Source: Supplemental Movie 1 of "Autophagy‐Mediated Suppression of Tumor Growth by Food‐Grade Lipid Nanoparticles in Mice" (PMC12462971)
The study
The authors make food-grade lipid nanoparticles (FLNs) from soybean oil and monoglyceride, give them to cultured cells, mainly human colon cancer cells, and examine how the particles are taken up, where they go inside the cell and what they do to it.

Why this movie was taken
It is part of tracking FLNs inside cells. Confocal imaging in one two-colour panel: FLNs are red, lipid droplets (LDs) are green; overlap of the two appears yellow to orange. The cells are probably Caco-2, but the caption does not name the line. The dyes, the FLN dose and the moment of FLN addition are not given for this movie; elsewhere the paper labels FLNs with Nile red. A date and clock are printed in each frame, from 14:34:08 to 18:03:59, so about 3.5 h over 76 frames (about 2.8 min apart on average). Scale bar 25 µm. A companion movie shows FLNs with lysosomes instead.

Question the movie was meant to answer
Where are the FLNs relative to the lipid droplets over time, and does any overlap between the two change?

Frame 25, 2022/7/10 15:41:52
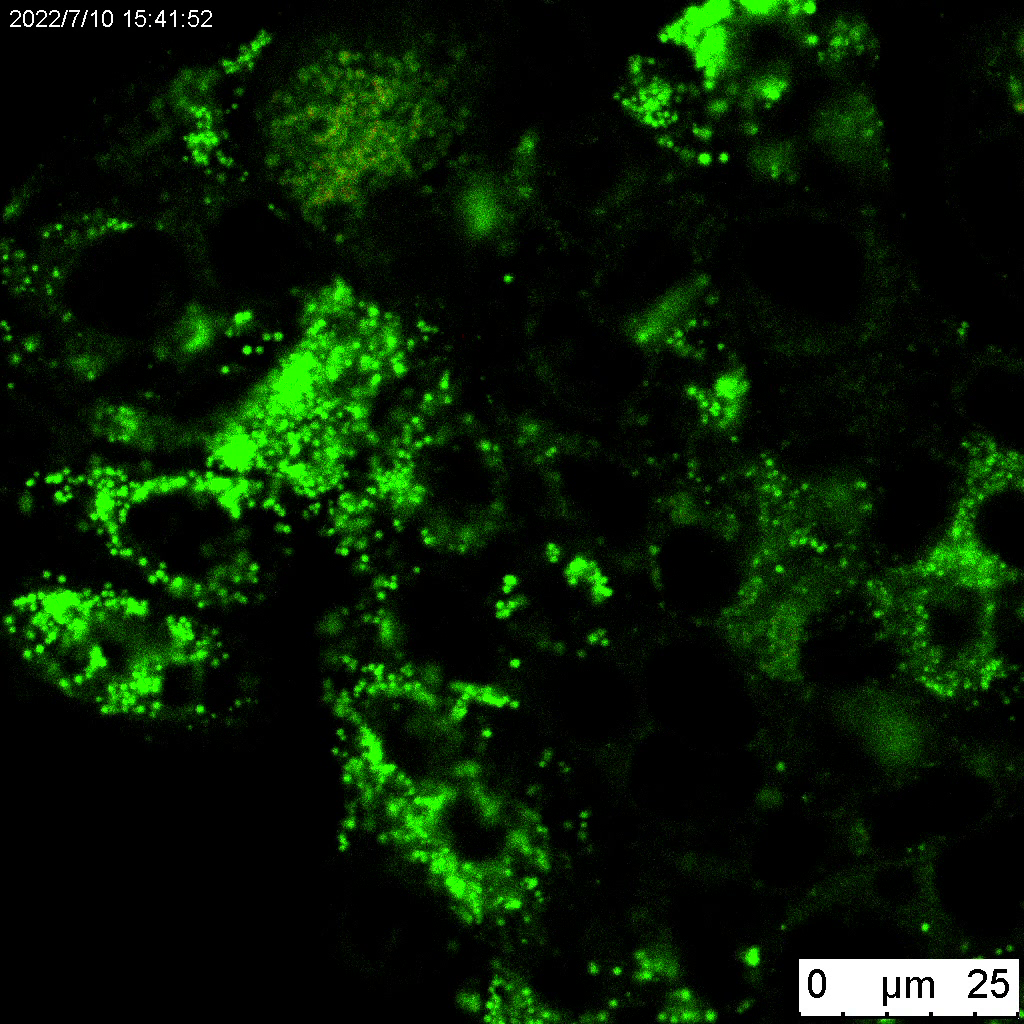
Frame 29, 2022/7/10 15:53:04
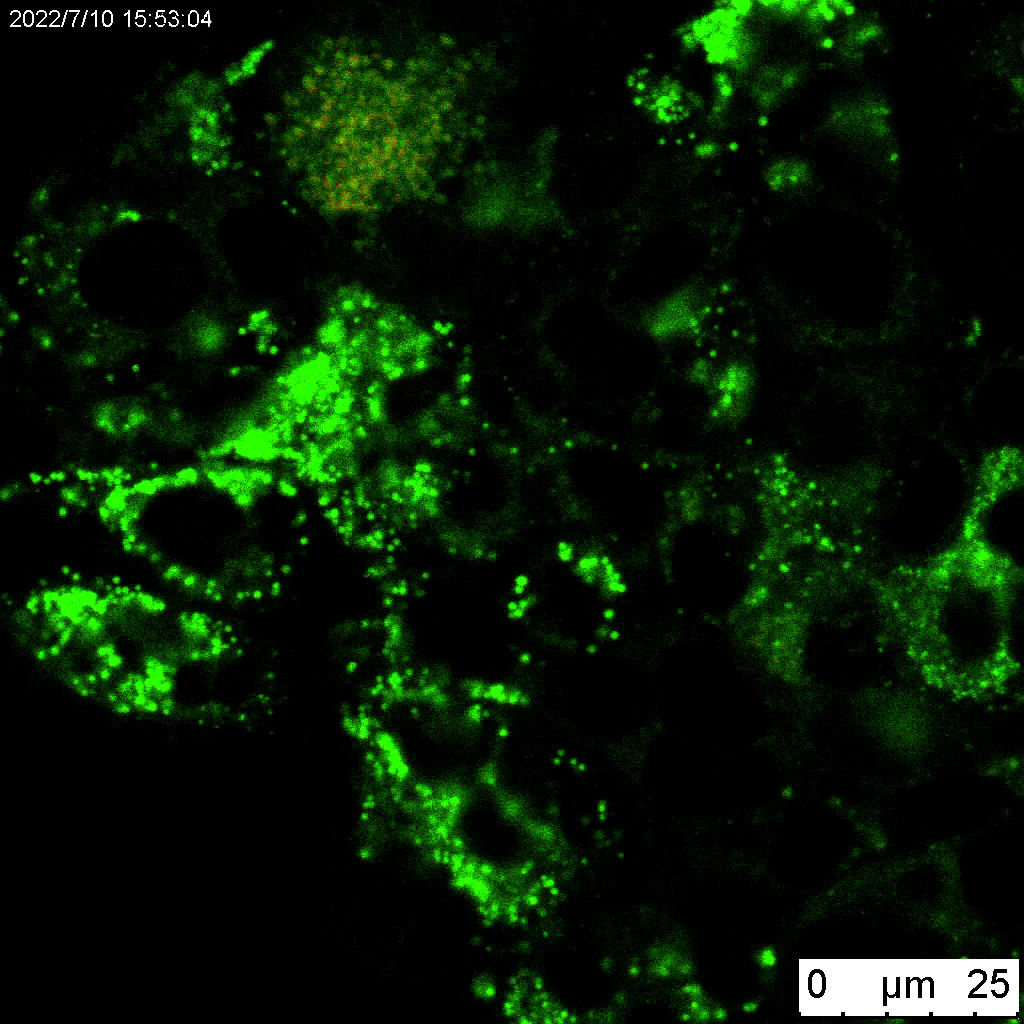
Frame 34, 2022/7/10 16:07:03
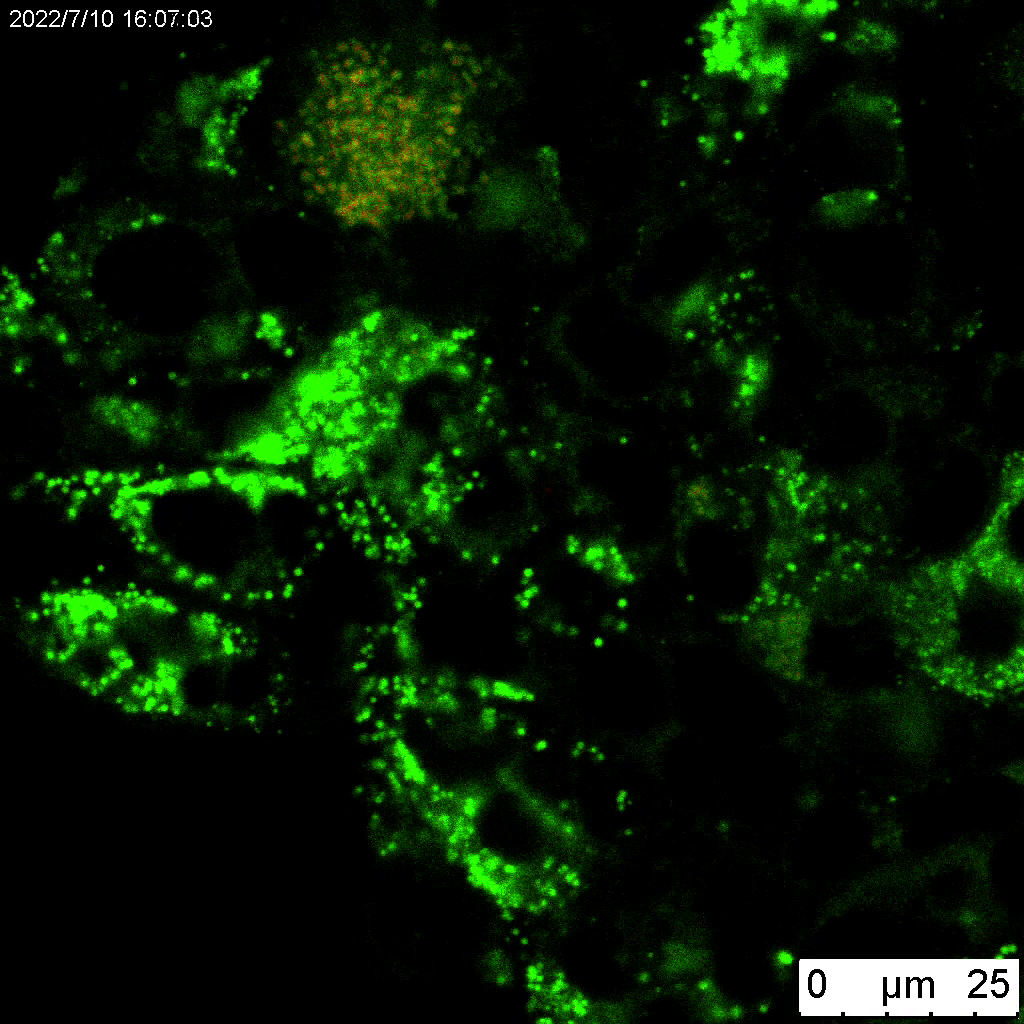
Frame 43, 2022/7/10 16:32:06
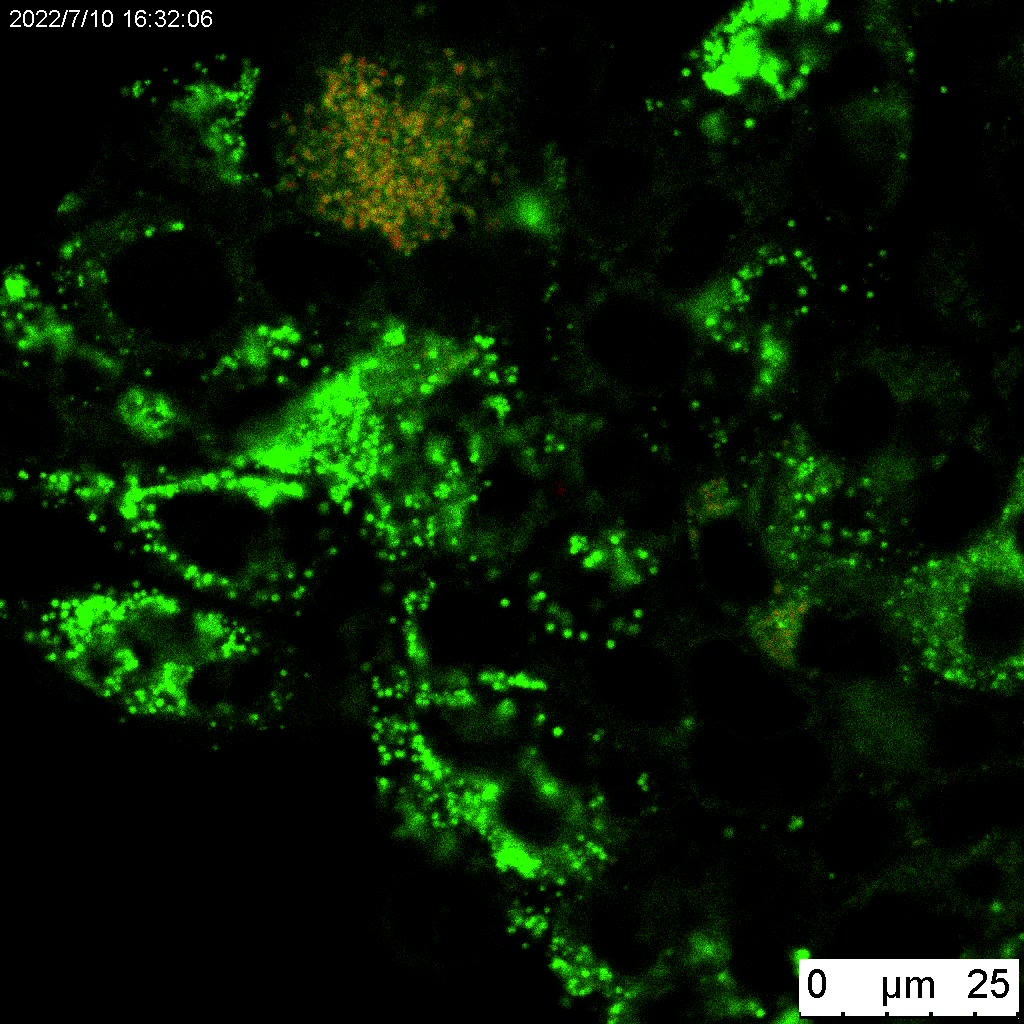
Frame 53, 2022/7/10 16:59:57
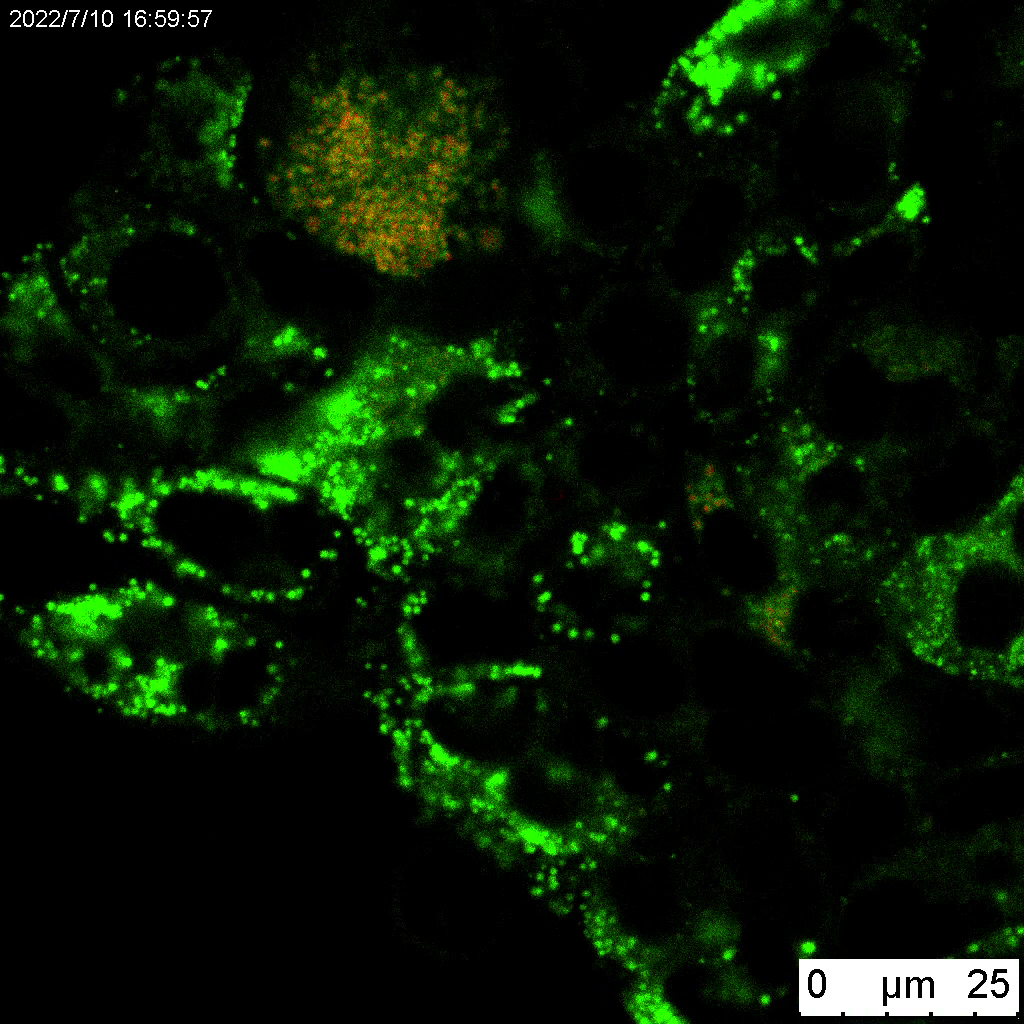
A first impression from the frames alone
FLN label enters weakly stained granules of one cell and bypasses the largest neutral-lipid sinks. Frames: a tint appears at about 15:33 on granules this cell held from the start and rises to strong mixed signal by 18:03, while the brightest droplets next door gain almost none. Knowledge: a free lipophilic dye such as Nile red normally partitions strongly into triglyceride droplets. Inference: if FLNs were shedding dye freely, the large stores should label early, so their exclusion leans toward label held in endocytic or degradative compartments. Cell-to-cell choice then depends on access, injury or endocytic activity rather than stored fat. It rests mainly on one cell.

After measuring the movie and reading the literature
Particle label fills one cell, skips fat droplets
In one film of one field, about nine-tenths of the red nanoparticle label seen at the end lay in the pale granules of a single rounded cell, while the brightest fat droplets of neighbouring cells gained almost none over three hours, and the paper uses what appears to be that same cell to illustrate particles merging with fat droplets.

What cannot be tested comes first. This movie has no lysosome marker, viability dye or free-dye control, and there is no second droplet field. The pattern can be measured; its cause cannot.

Lipophilic label that exchanged freely should collect where neutral lipid is. Here it does not. After removing the red component of the green display colour, the rounded granular cell has no red excess at frame 16, then fills over 2.5 h, from 36 pixels at 15:22 to 29,726 at 18:03. Red lies on its green granules: correlation about 0.5, lost with a 9-pixel shift. At the end this 1 cell holds 91.8% of the red-excess pixels in the field; ten small foci hold the rest. In 6 of 6 droplet-rich regions mean excess stays at or below 3.5, and the brightest green shows no gain. Red injected at +10 into those droplets and recompressed would have been visible. At matched green the granular cell reaches 62 against 0.9 elsewhere.

Results against a clean split: the bright cell just below has two faint foci and reaches 3.2% of pixels above threshold, and the right-hand cell 2.7%. The reader's observation stands as strong preference, not absolute exclusion.

The interpretation is partly supported. Lack of label in large stores argues against fast dye exchange. Retention in endolysosomes is inference. Movie 2 leans that way: 131 of 163 bright lysosome-marker spots gain red. But that gain is roughly synchronous across the field, mean green rises too, most dimmer spots gain nothing, and red-only particles are common. The granular cell looks unusual before any red, so injury or detachment is a serious rival. Nile red's yellow emission in neutral lipid could hide some label, though the paper images droplets in red with it.

The paper reports 41% droplet overlap at 2 h, and its Figure 1C example appears to be this cell, with the unlabelled droplet-rich neighbour in view. Figure 4A shows uneven label among cells but no droplets. I found no discussion of selectivity in the passages read; supplement images could not be opened. Perilipin-2 overlap at 24 h is later and does not conflict.

Nearest opened outside paper: PMC4355425, where Nile red passes widely by contact. Variable uptake and dye artefacts are known kinds (abstracts). What is left as new is this per-cell case, which weakens the pictured early evidence for one field and not the pooled ratios. Decisive test: droplet, LAMP1 and viability markers together with free Nile red, in many fields.

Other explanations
1) Damaged, dying or detached cell admitting particles or dye (0.3). For: rounded, granular and different from neighbours before any red. Against: gradual 2.5 h rise; small foci in other cells. No viability test.
2) True fusion with small droplets of a permissive cell, the paper's reading (0.15). For: red lies on droplet-channel granules; perilipin-2 overlap at 24 h. Against: bright droplets in 6 of 6 neighbouring regions gain little.
3) Spectral blindness (0.1): Nile red is yellow in neutral and red in polar lipid (PMC4355425), so droplet label may be under-recorded. Against: the paper shows droplets with Nile red in red (Fig 1B). Detection windows for this movie not found.
4) Photoconversion, autofluorescence or bleed-through (<0.05): the brightest green should show it most and shows none.
5) Focus, drift or compression (<0.05): the gain spans 50 frames, and injected red survives recompression; focus may alter magnitude.

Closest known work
Nearest opened: PMC12462971 (source), same movie; claims general droplet fusion. Left as new: the per-cell selectivity and the unlabelled bright droplets.
PMC4355425 (opened passages): Nile red from polymer nanoparticles reaches cytosol and vesicular spots by contact, without endocytosis, in prostate cancer cells; differs in particle and cell, and predicts wide dye transfer, which is not seen here.
PMC5707566 (opened, keyword passages): Nile red corn-oil emulsions enter Caco-2 cells, time- and energy-dependent; no per-cell or droplet-organelle result found with my keywords.
PMC9131125 and PMC8399891 (abstracts only): cell-to-cell variation in internalisation; dye leakage misleads tracking.

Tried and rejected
Bleed-through and display colour: fixed R/G removed, pre-onset frames checked. Saturation or video compression hiding red: injected red recovered, and Movie 2 shows red on saturated green. Green intensity as cause: green-matched comparison. Strict one-cell claim: rejected, 10 further foci. Label in medium: display clips to about zero there, cannot judge. Inward front from cell edge: label is weaker at the edge, but thickness and focus confound it. Granule motion as death test: uninformative at 2.8 min spacing.

